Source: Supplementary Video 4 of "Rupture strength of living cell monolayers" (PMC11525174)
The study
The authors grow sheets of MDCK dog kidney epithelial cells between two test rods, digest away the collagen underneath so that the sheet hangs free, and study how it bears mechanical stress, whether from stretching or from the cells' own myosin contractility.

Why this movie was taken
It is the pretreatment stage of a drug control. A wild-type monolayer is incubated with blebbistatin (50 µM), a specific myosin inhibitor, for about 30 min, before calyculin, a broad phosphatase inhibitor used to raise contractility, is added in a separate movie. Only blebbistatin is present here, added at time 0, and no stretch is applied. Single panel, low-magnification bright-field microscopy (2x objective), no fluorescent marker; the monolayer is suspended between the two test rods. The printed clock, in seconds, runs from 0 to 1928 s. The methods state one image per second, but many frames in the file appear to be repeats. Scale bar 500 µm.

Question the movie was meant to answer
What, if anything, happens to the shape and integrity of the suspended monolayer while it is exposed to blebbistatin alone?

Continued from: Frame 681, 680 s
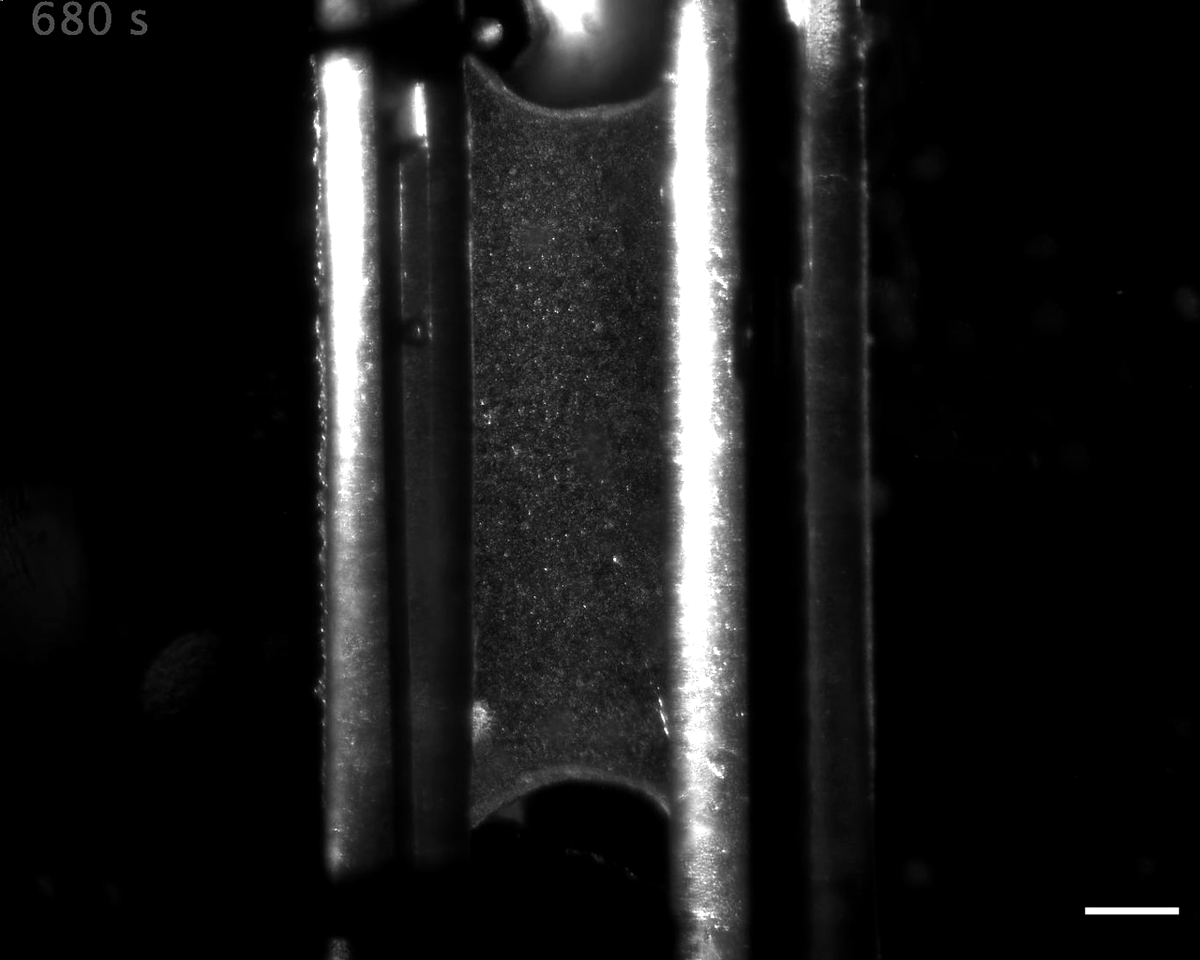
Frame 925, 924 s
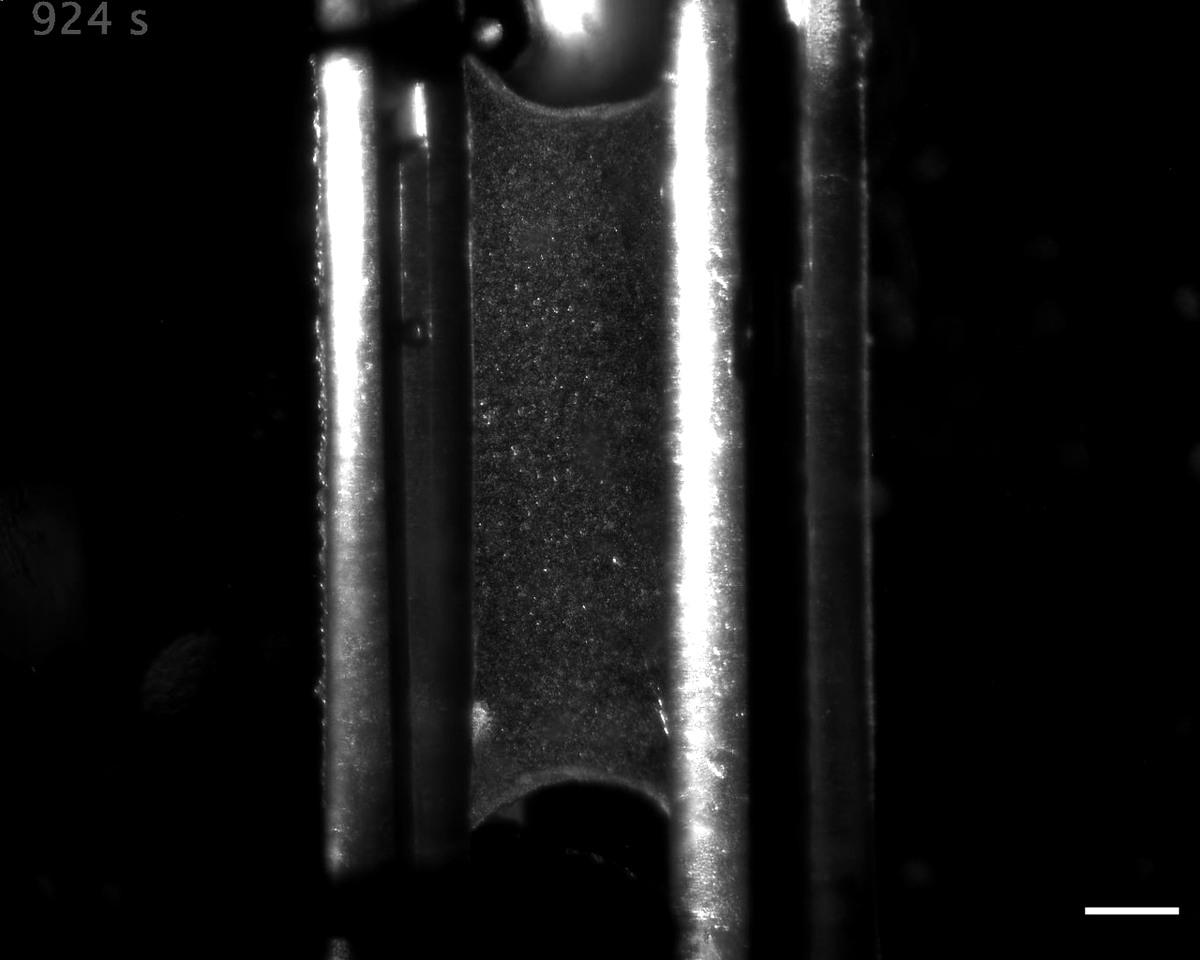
The monolayer is slowly relaxing outward, though it remains whole at just over fifteen minutes in blebbistatin. In these four minutes the upper free margin moved out by about 5 µm and the lower by about 2 µm, making each bow slightly shallower, while the interior shifted another 3 µm toward the darker rod. Both rod attachments stay intact and no gap opens among the cells.

The margins move in opposite directions, so this is not a shift of the whole sheet: the tissue is lengthening parallel to the rods, by about 0.2% so far. A bow reflects the balance between tension along the rim and tension across the sheet. Losing contractility should also increase the tissue's resting length, and the free margins are where it can extend. Falling myosin tension is therefore a likely cause, with creep or cell swelling as alternatives. Failing contacts would be expected to open gaps as the sheet lengthens, and none appear, so junctions and keratin are probably holding.

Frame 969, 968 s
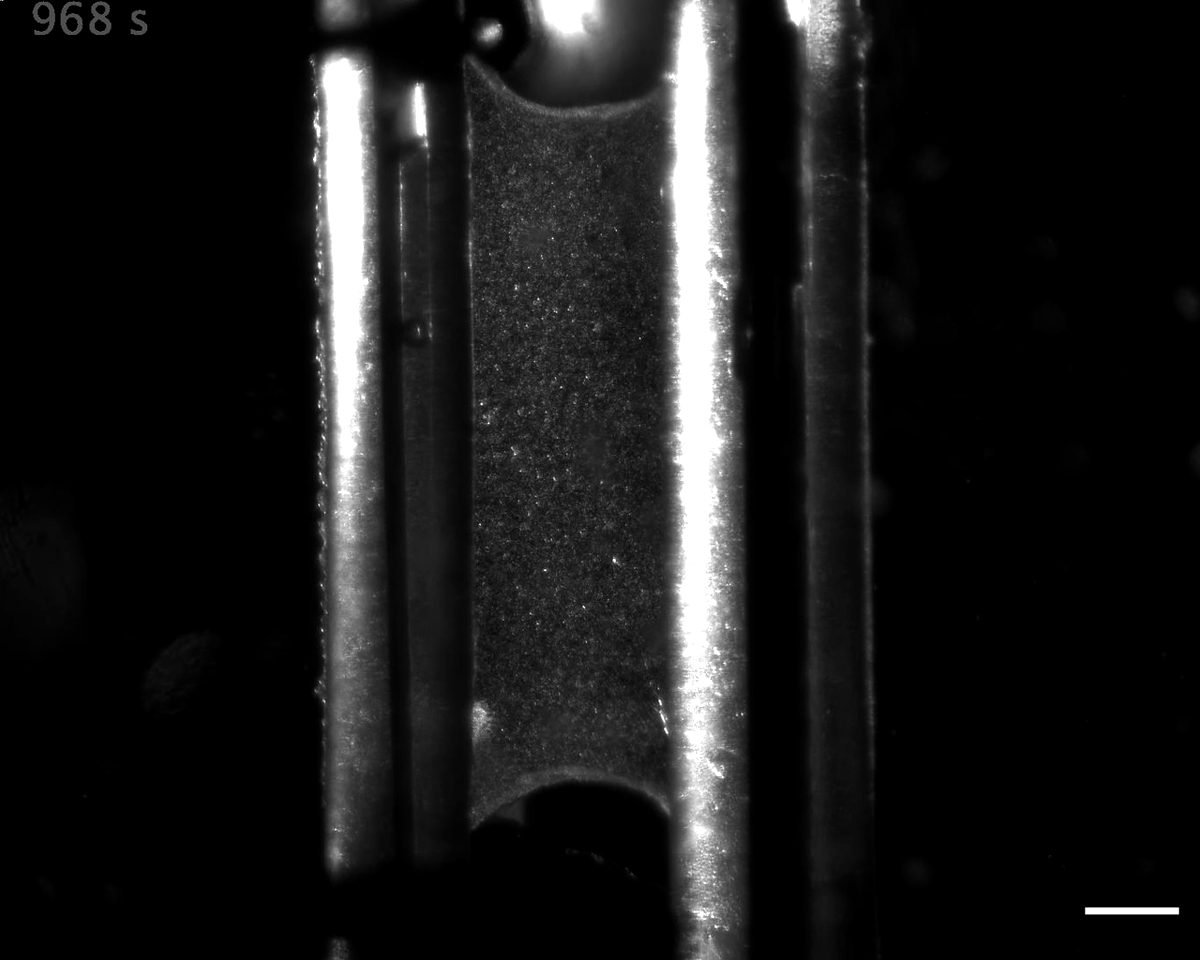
The monolayer moved by no more than about 1 µm over these 44 s, now just past sixteen minutes in blebbistatin and about halfway through the incubation. The cells stay joined to one another and to both rods: the tissue along the lower stretch of each rod shows no peeling, and the lower free margin neither retracts nor frays.

No folds are visible, but a shallow out-of-plane buckle could go unseen in this face-on, low-magnification view, so the sheet's resting length remains unknown. In other suspended epithelia, myosin-driven pre-tension keeps the sheet flat when it is shortened, and losing it makes buckling easier. Here the rods do not approach, so even a sheet with little pre-tension could stay nearly flat, taking up any extra length at its free margins instead. Junctions and keratin are probably keeping it continuous under whatever load remains.

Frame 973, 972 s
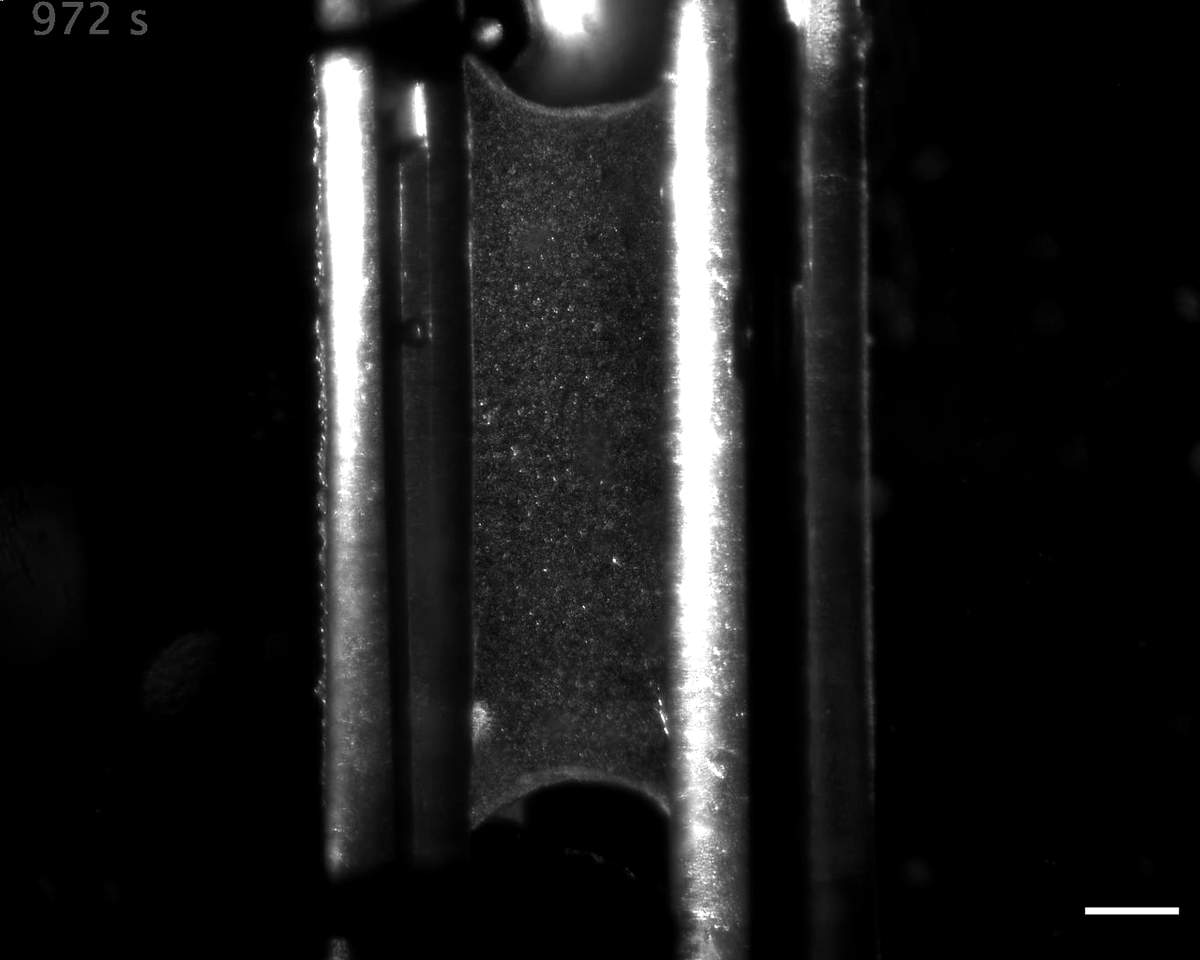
The monolayer did not visibly change over these 4 s, a little past sixteen minutes in blebbistatin. Its lower free margin keeps the same arc, the cells beside it stay joined to both rods, and the bright granules in the lower half hold their spacing, so no tear or sudden recoil occurred at a scale visible here.

So short an interval can rule out abrupt failure, but not slow creep or a gradual fall in myosin-driven tension. The cells are probably still held together by cadherin and desmosomal contacts linked to the remaining actin and keratin, under whatever load is left at fixed rod spacing. The stillness adds no new evidence on how completely myosin is inhibited.

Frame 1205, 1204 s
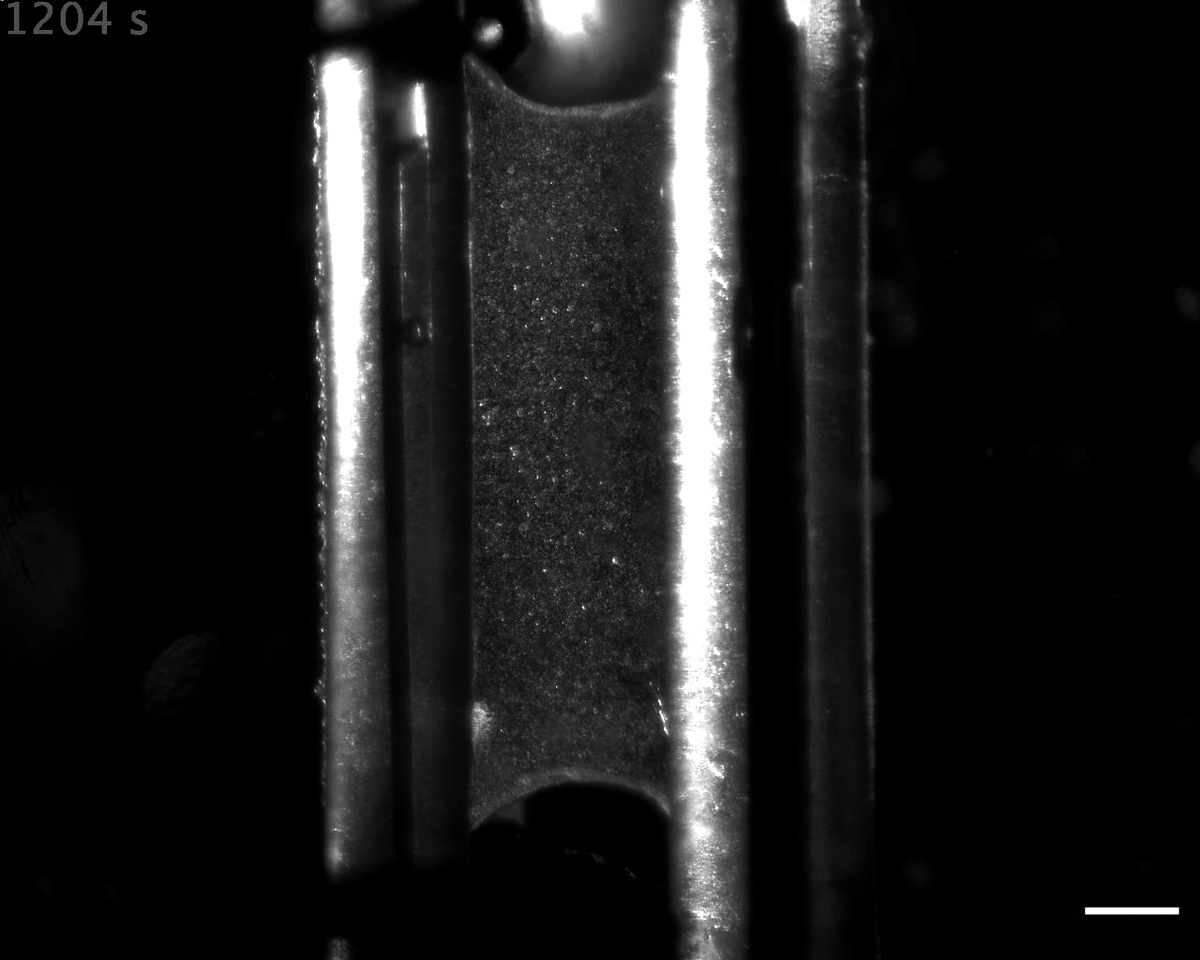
The monolayer keeps relaxing slowly, reaching twenty minutes in blebbistatin. Over nearly four minutes both free margins moved outward by about 4 µm and the interior shifted a further 4 µm toward the darker rod. Since drug addition the margins have moved about 13-14 µm and the interior about 16 µm, roughly one cell width. No tear opens, and the cells stay joined along both rods.

The sideways shift is largest in the part of the sheet nearer the darker rod and fades toward the brighter one, while the rods themselves stay put. The tissue beside the brighter rod is therefore being lengthened, and that beside the darker rod shortened, tilted out of the plane or drawn onto the rod. Cells that still contract near one rod would pull relaxed neighbours toward it in this way, so tension may not have fallen evenly. Uneven thickness or attachment could do the same. Junctions, keratin and remaining actin probably transmit the movement without letting cells separate.

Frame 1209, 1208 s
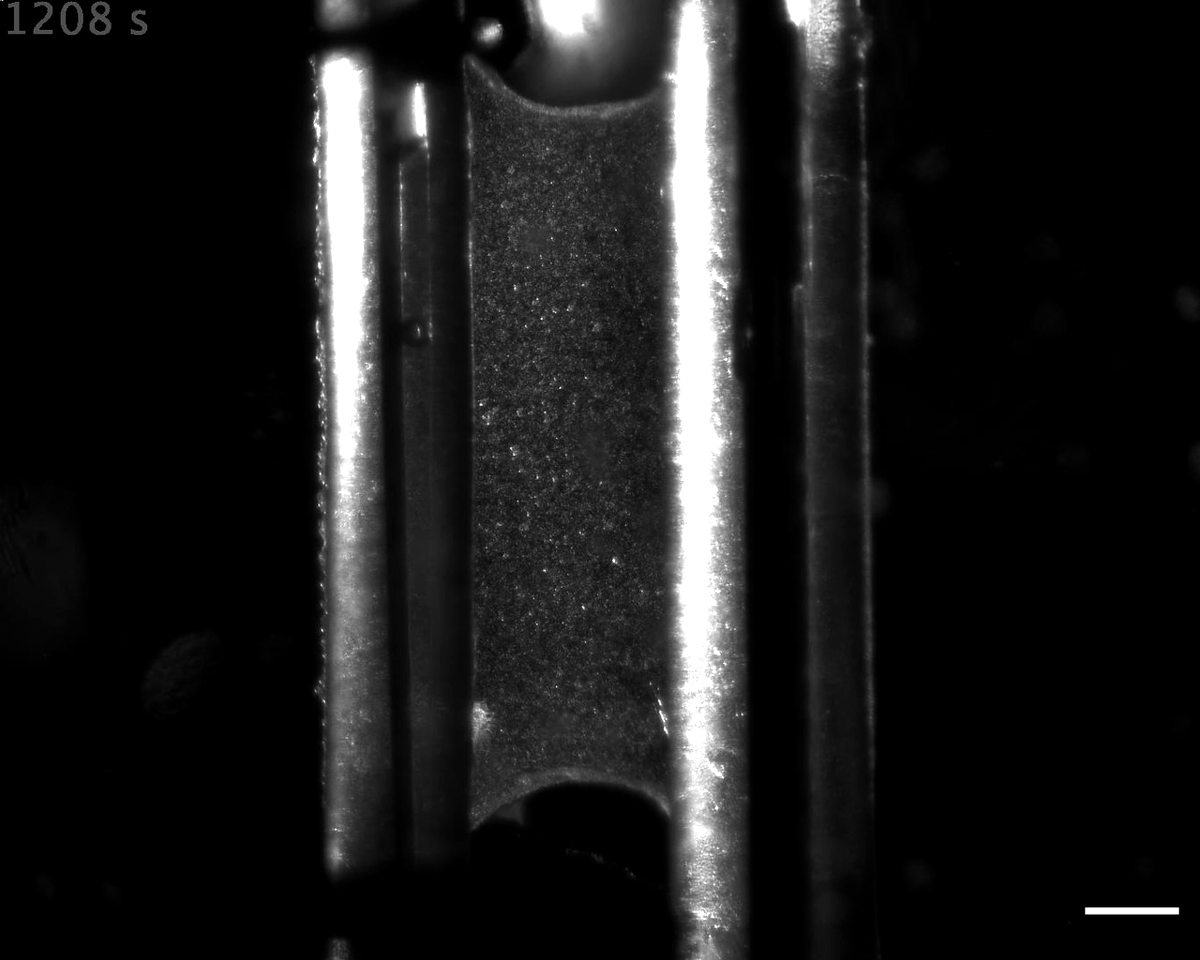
The monolayer did not visibly change over these 4 s, just past twenty minutes in blebbistatin. The cells along the lower free margin keep the same arc and stay joined to both rods, and the bright granules hold their spacing, so no contact between cells gave way on a scale visible here.

This rules out an abrupt tear or recoil in the interval, but not a slow fall in tension. Cadherin and desmosomal contacts, with keratin and the remaining actin cortex, are probably still carrying whatever load is left at fixed rod spacing. The stillness adds no new evidence on how fully myosin is inhibited.

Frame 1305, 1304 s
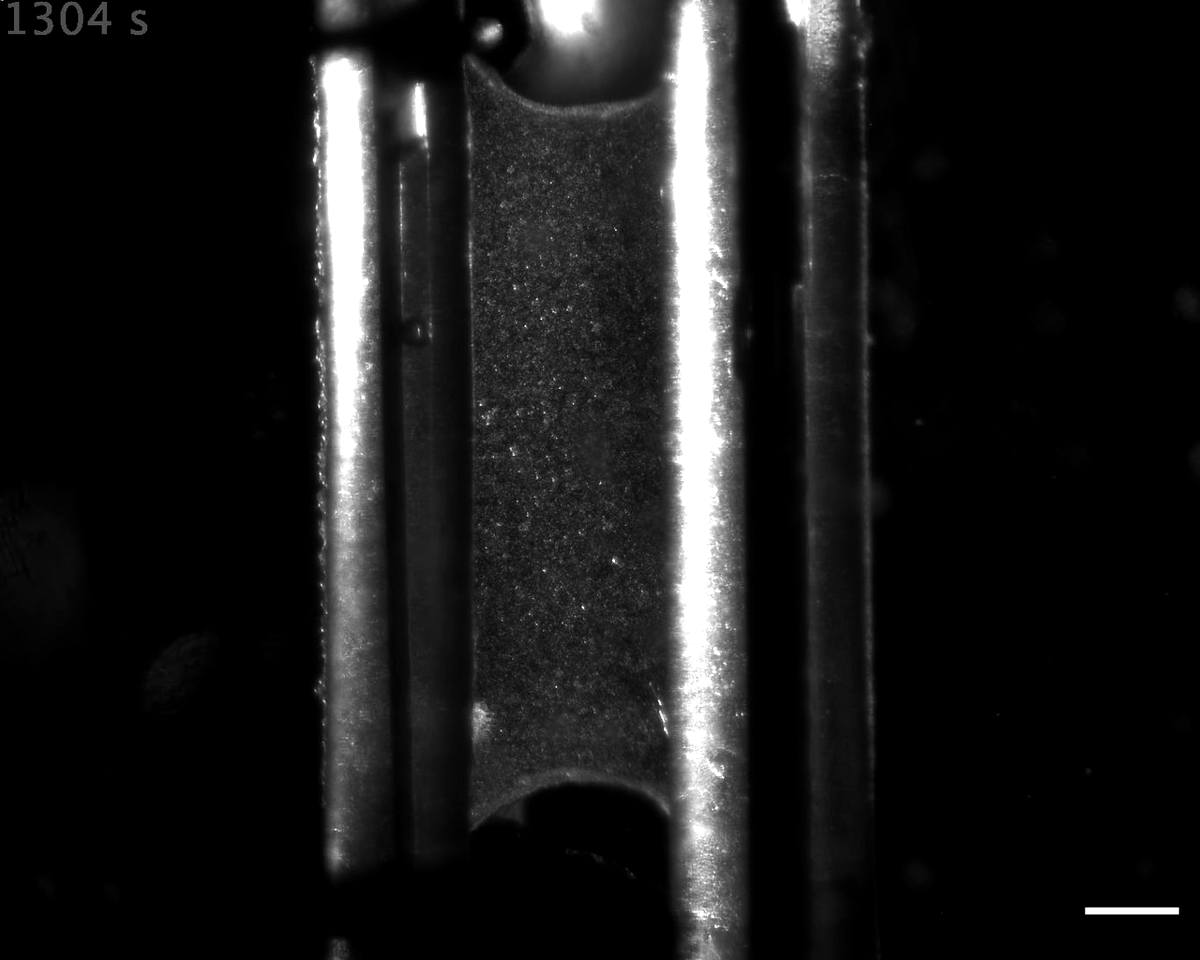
The monolayer did not visibly change over these 96 s, now almost 22 minutes into blebbistatin. Its cells stay joined to one another and to both rods: both free margins keep their arcs, and the persistent bright granules keep their places, with no gap opening among them.

The stable granules also give no sign of widespread cell loss. Epithelial cells that die or are extruded typically round up and scatter more light, and no new cluster of such bright bodies builds up on the sheet, although single extrusions could be lost in the granularity at 2x. The drug is therefore probably tolerated at this stage, with cadherin and desmosomal contacts and the keratin network keeping the sheet continuous whatever myosin tension remains. That matters for the coming calyculin step, since the sheet should enter it without obvious prior damage, but the degree of myosin inhibition is still unmeasured.

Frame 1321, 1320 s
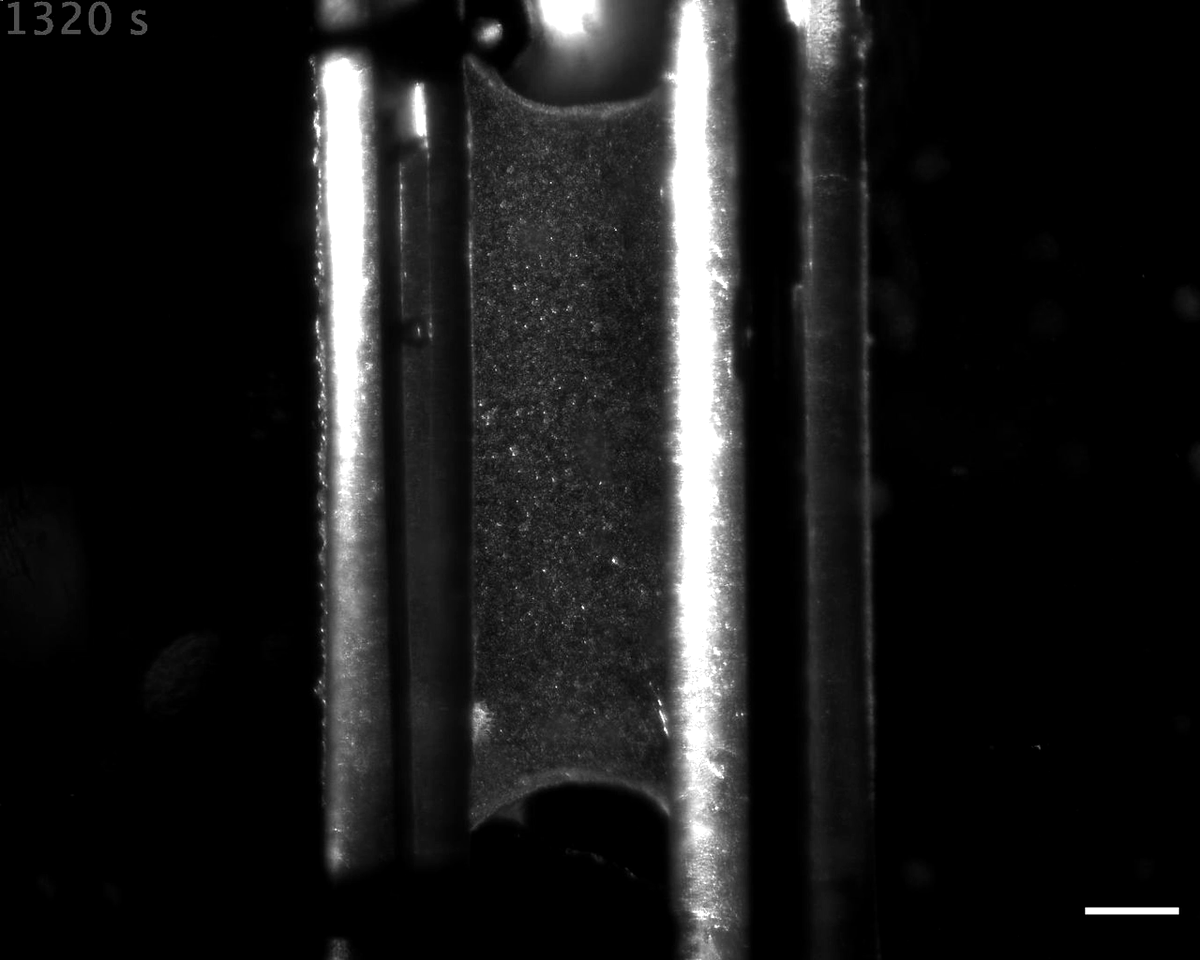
The monolayer did not visibly change over these 16 s, now 22 minutes into blebbistatin. Its cells stay joined to each other and to both rods: the lower free margin keeps its arc, the bright granules beside and above it hold their spacing, and no gap opens where the margin meets either rod.

Over so short a time, the stillness rules out only an abrupt tear or recoil large enough to see at 2x, not a slow fall in myosin-driven tension. Cadherin and desmosomal contacts, with keratin and the remaining actin cortex, are probably still carrying whatever load is left at the fixed rod spacing. The interval adds no new evidence on how fully myosin is inhibited.

